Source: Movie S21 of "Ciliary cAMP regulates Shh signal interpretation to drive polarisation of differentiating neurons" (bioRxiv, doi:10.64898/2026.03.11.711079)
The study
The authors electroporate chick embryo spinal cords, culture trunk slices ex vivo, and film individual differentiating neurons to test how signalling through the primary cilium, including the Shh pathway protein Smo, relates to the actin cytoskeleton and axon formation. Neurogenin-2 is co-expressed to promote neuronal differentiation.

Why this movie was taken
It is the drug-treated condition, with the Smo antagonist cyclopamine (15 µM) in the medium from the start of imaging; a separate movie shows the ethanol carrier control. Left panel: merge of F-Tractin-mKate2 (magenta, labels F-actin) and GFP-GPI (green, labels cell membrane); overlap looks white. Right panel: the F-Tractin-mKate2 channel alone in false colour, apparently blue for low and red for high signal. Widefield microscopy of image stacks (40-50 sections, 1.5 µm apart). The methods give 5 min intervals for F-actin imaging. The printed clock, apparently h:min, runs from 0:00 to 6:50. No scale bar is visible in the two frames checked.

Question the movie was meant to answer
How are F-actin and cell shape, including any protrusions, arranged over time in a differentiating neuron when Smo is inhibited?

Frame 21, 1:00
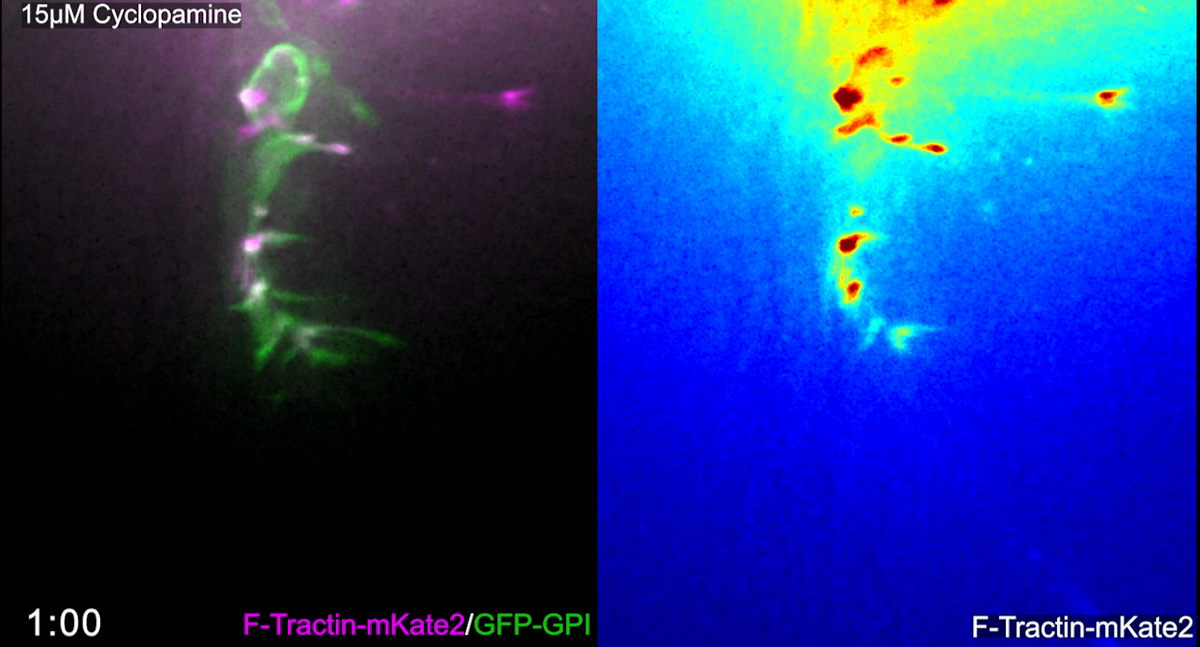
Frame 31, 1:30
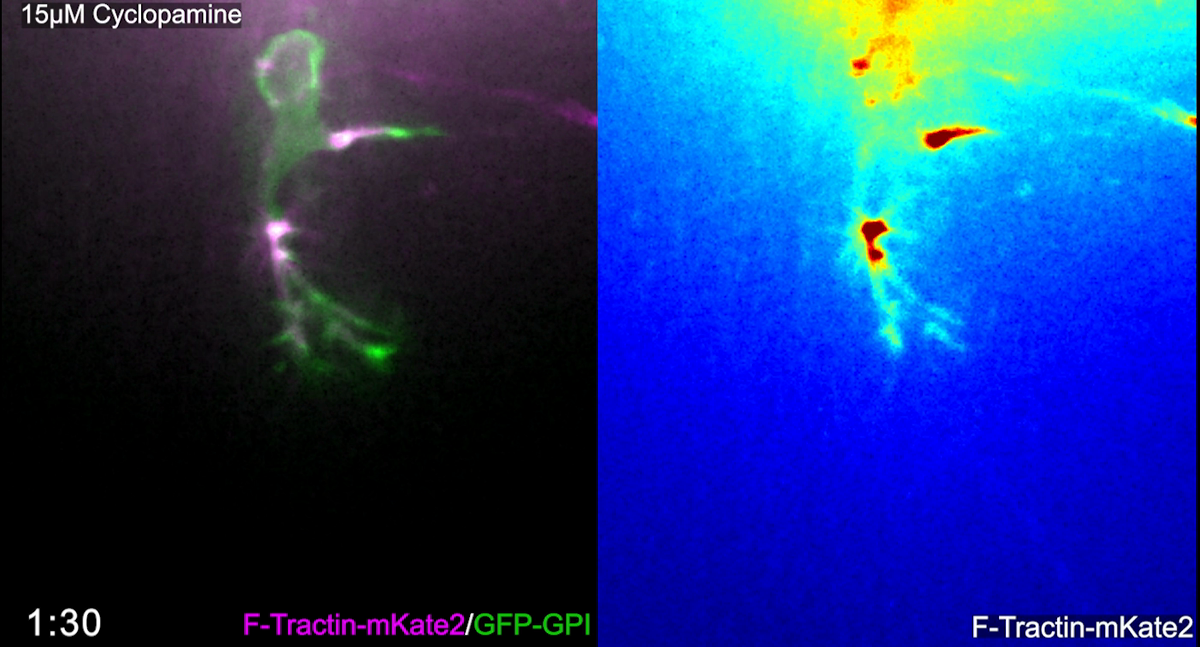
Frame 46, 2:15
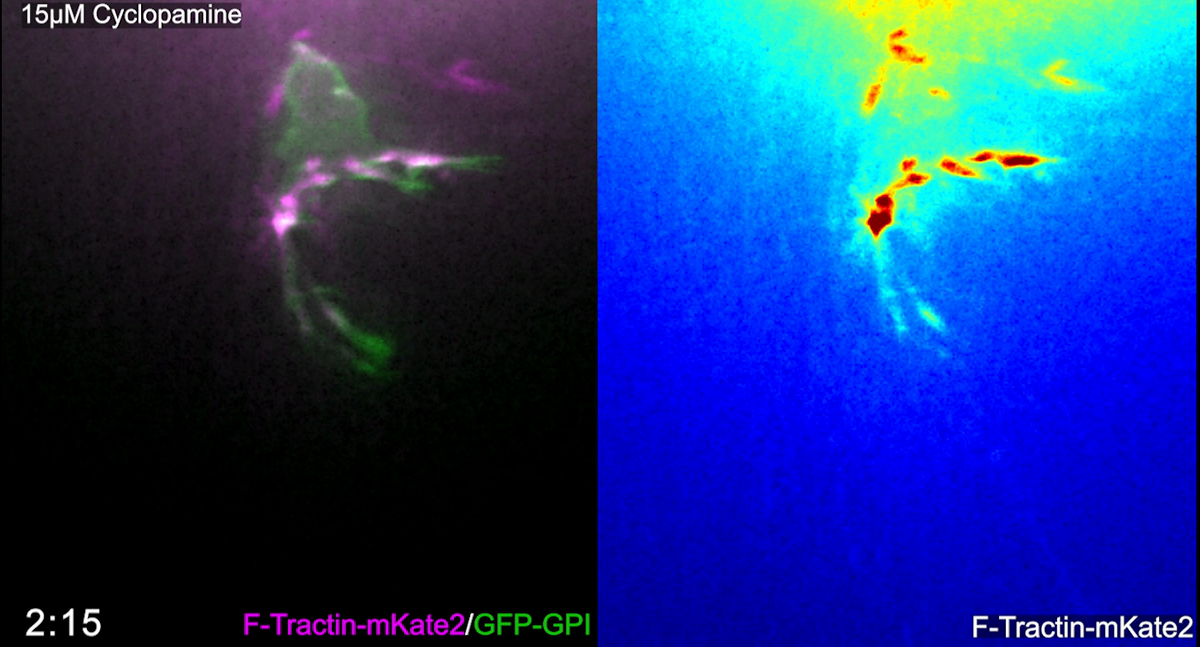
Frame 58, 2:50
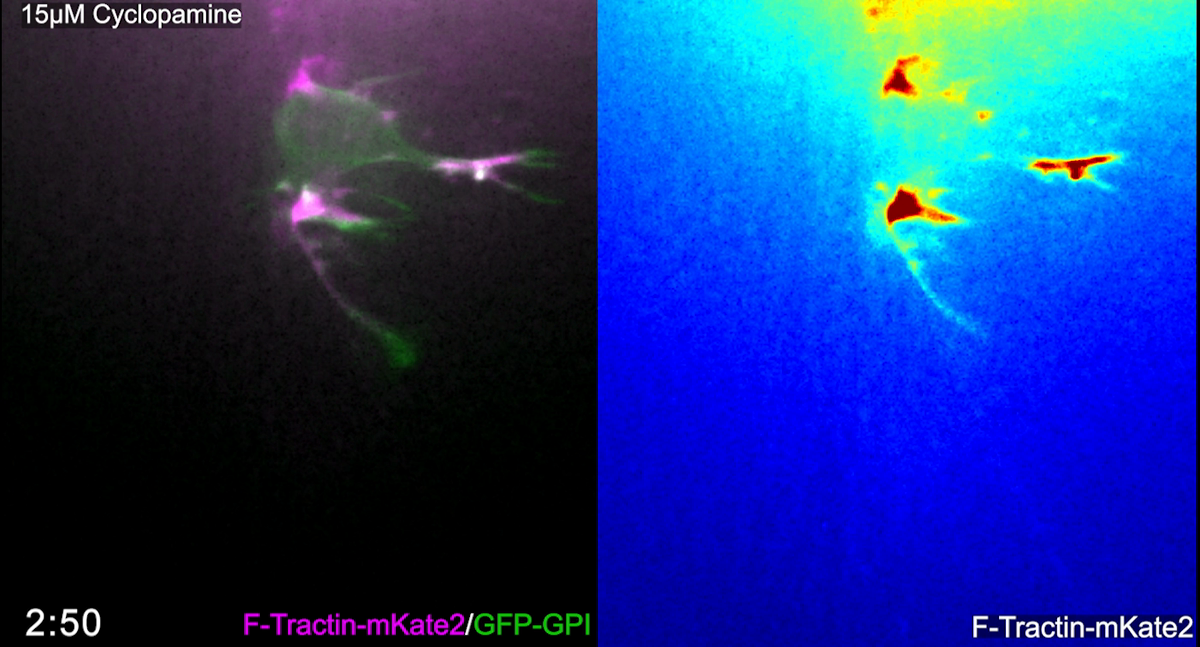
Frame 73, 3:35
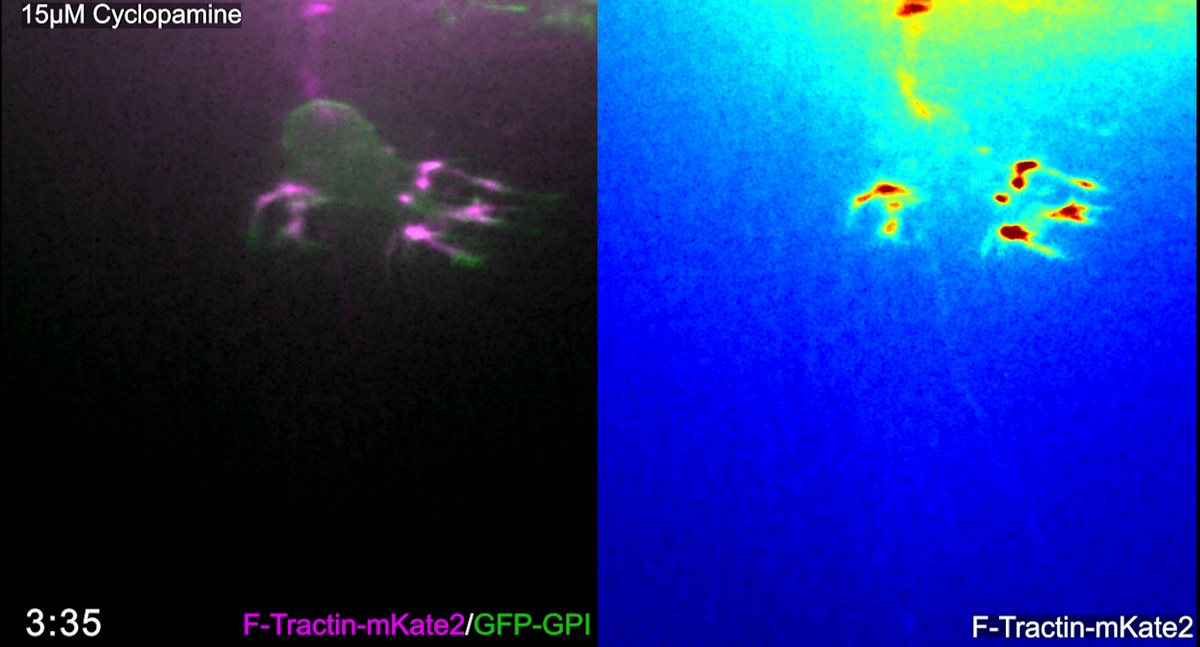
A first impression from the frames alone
Actin builds up at the base while the process beyond thins, then focus and process disappear together. Seen: the focus enlarges by 1:30 and stays dense to 3:05, when it forms a hooked arc around the process root. Beyond it the fork is lost, and the shaft becomes thin and F-Tractin-poor with a swollen GFP-GPI-rich end at 2:30-2:50. Between about 3:00 and 3:15 the shaft collapses and the focus breaks into scattered smaller foci. Inference: the basal focus could starve the shaft of actin, act as a contractile or filtering gate at its neck, or bear tension that collapse releases. Actin loss before collapse would make this a gradual disconnection with an abrupt end. Reduced supply to a process already failing for other reasons is equally possible.

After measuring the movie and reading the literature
Actin mass sits at base before axon collapse
In one drug-treated newborn chick neuron the cell body moves down onto a growing mass of actin at the root of its main process, and the process is then lost within about ten minutes; actin in the thin shaft partly recovered before the loss, so steady starvation by the mass does not fit.

No cause can be shown here: one cell and one collapse, with no myosin or microtubule reporter, a saturated display and a single ethanol cell for comparison. Supplementary Figure S4D was not opened.

Under cyclopamine, this newborn spinal neuron begins with a long process bearing several side protrusions. By 1:30 a dense F-actin mass sits part-way down it, below the cell body. By 2:35 the mass is about 1.7 times larger by display intensity, though saturated and partly confounded by the arriving soma edge. The fork is lost, leaving one thin shaft with a swollen, membrane-rich, actin-poor end. Between 3:05 and 3:15 the shaft goes and the mass breaks up as many new protrusions form. That much of the observation is right.

Two things change its meaning. First, the cell body travels down and meets the mass by about 2:40-2:50 while the process tip stays put; the focus becomes basal partly because the soma reaches it. Second, the shaft is not steadily drained. Its F-Tractin falls to 94 at 2:35, climbs to 280 at 2:50 and is 143 at 3:05. Away from the root the rebound is weaker, 81 to 188, and does not regain the 2:15 level. The ratio to membrane signal rises rather than falls, which goes against the first reader's starvation idea, though GFP-GPI is not a volume marker. Tip membrane signal falls by two thirds from 2:25 to 3:05.

The ethanol cell also has a saturated actin focus at its axon root with the soma close by, and its shaft F-Tractin falls too, yet it extends. Neither feature alone is sufficient for collapse. The full sequence repeats in 0 of 5 other movies opened; the GPR161-knockdown movie has a possible partial match, unmeasured.

I favour withdrawal of a process whose growth cone is failing (45%). Evidence against it: the focus grew before the tip drained, the control tip was briefly actin-poor, and the SAG axon kept an actin-rich tip until shortly before it collapsed. Contraction or an actin wave from the soma side is a close rival (30%), with precedent in cortical neurons.

The paper prints this cell in Figure 4D and marks the focus as 'retained' before dispersal; I found no discussion or plot of its growth or timing. Collapse under cyclopamine was published by the same laboratory in 2020. What remains is a timing detail from one cell.

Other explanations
1. Contractile actomyosin at the root, or a soma-centred actin wave, withdraws the process (about 30%). For: the focus grows before the tip drains; base actin peaks 35-40 min before collapse; side processes also shorten between 3:10 and 3:15 by eye; published precedent; possible partial match in S23. Against: the ethanol cell has a root focus without retraction (1 of 1); other protrusions grow at the same moment, so retraction is not global; no myosin data. Side-process identity across a 5 min step is uncertain.
2. Focus starves the shaft of actin (about 10%). For: shaft F-Tractin falls from 233 to 94 while the focus grows from 227k to 297k (2:15-2:35), and in the 30-65% window it never regains its 2:15 level. Against: it then rises to 280 (10-65%) or 188 (30-65%) by 2:50 while the focus is still large (271k), with collapse 20 min later. In the ethanol cell shaft F-Tractin also falls, 574 to 315, and R/G 0.72 to 0.29, while the axon extends.
3. Filtering gate at the neck (about 5%). Nothing here tests transport; the rebound argues against a complete block.
4. Imaging artefact: plane, bleaching, saturation or repeats (about 10%). Both channels vanish together while new protrusions stay sharp; repeats were removed; but projection method and display scaling are unknown. A faint red line remains beyond the shaft after collapse; one resembling it is visible at 0:00 and may belong to another cell.

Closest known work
Nearest: PMC7252506 (opened, selected passages): same laboratory, system and dose; abrupt axon collapse within 4 h of cyclopamine (17/28 cells). Same: the collapse. Differs: no F-actin timing in the passages read.
PMC13538037 (opened, selected passages): soma-initiated ARP2/3 actin waves with myosin II retract neurites in untreated cortical neurons. Same: soma-side actin build-up before retraction. Differs: cell type, oscillation, myosin tested; here one Smo-inhibited spinal neuron.
PMC4289176 (opened, selected passages): F-actin enriched in the proximal leading process before the soma advances in cerebellar granule neurons. Same: soma moves onto an actin-rich root. Differs: migration; collapse not described in the passages read.
PMC5812996 (opened, selected passages): growth cone collapse and F-actin loss are early events in degenerating DRG axons. Differs: trophic withdrawal, no root focus in the passages read.
PMC3705140 (opened, selected passages): growth cone collapse with retraction in NG108-15 cells. Differs: cell line, tip-centred.
Left as new: the timing, in one cell, of root-focus growth, soma arrival, shaft actin rebound and loss under Smo inhibition.

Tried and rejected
An automatic trace from thresholded focus to tip took wrong paths at 2:40 and 3:05; replaced by hand-anchored, locally recentred traces with three integration widths. Before about 2:25 the trace follows one branch of a fork, so it is less comparable. Phase-correlation drift was discarded. Shaft width does not separate drug from control: 10-15 px from 1:45 to 3:05 here, 14-18 px in S20, overlapping and with the movies' pixel sizes not matched; I dropped it as evidence. Intensities were not compared between movies because display scaling is unknown. S25, S23, S19 and S14 were judged by eye. The trace gave little signal at 3:15 after collapse (R 13, G 10) and strong signal in S20 (R 315-574), so it separates presence from absence. No measurement of myosin, microtubules or transport was possible.

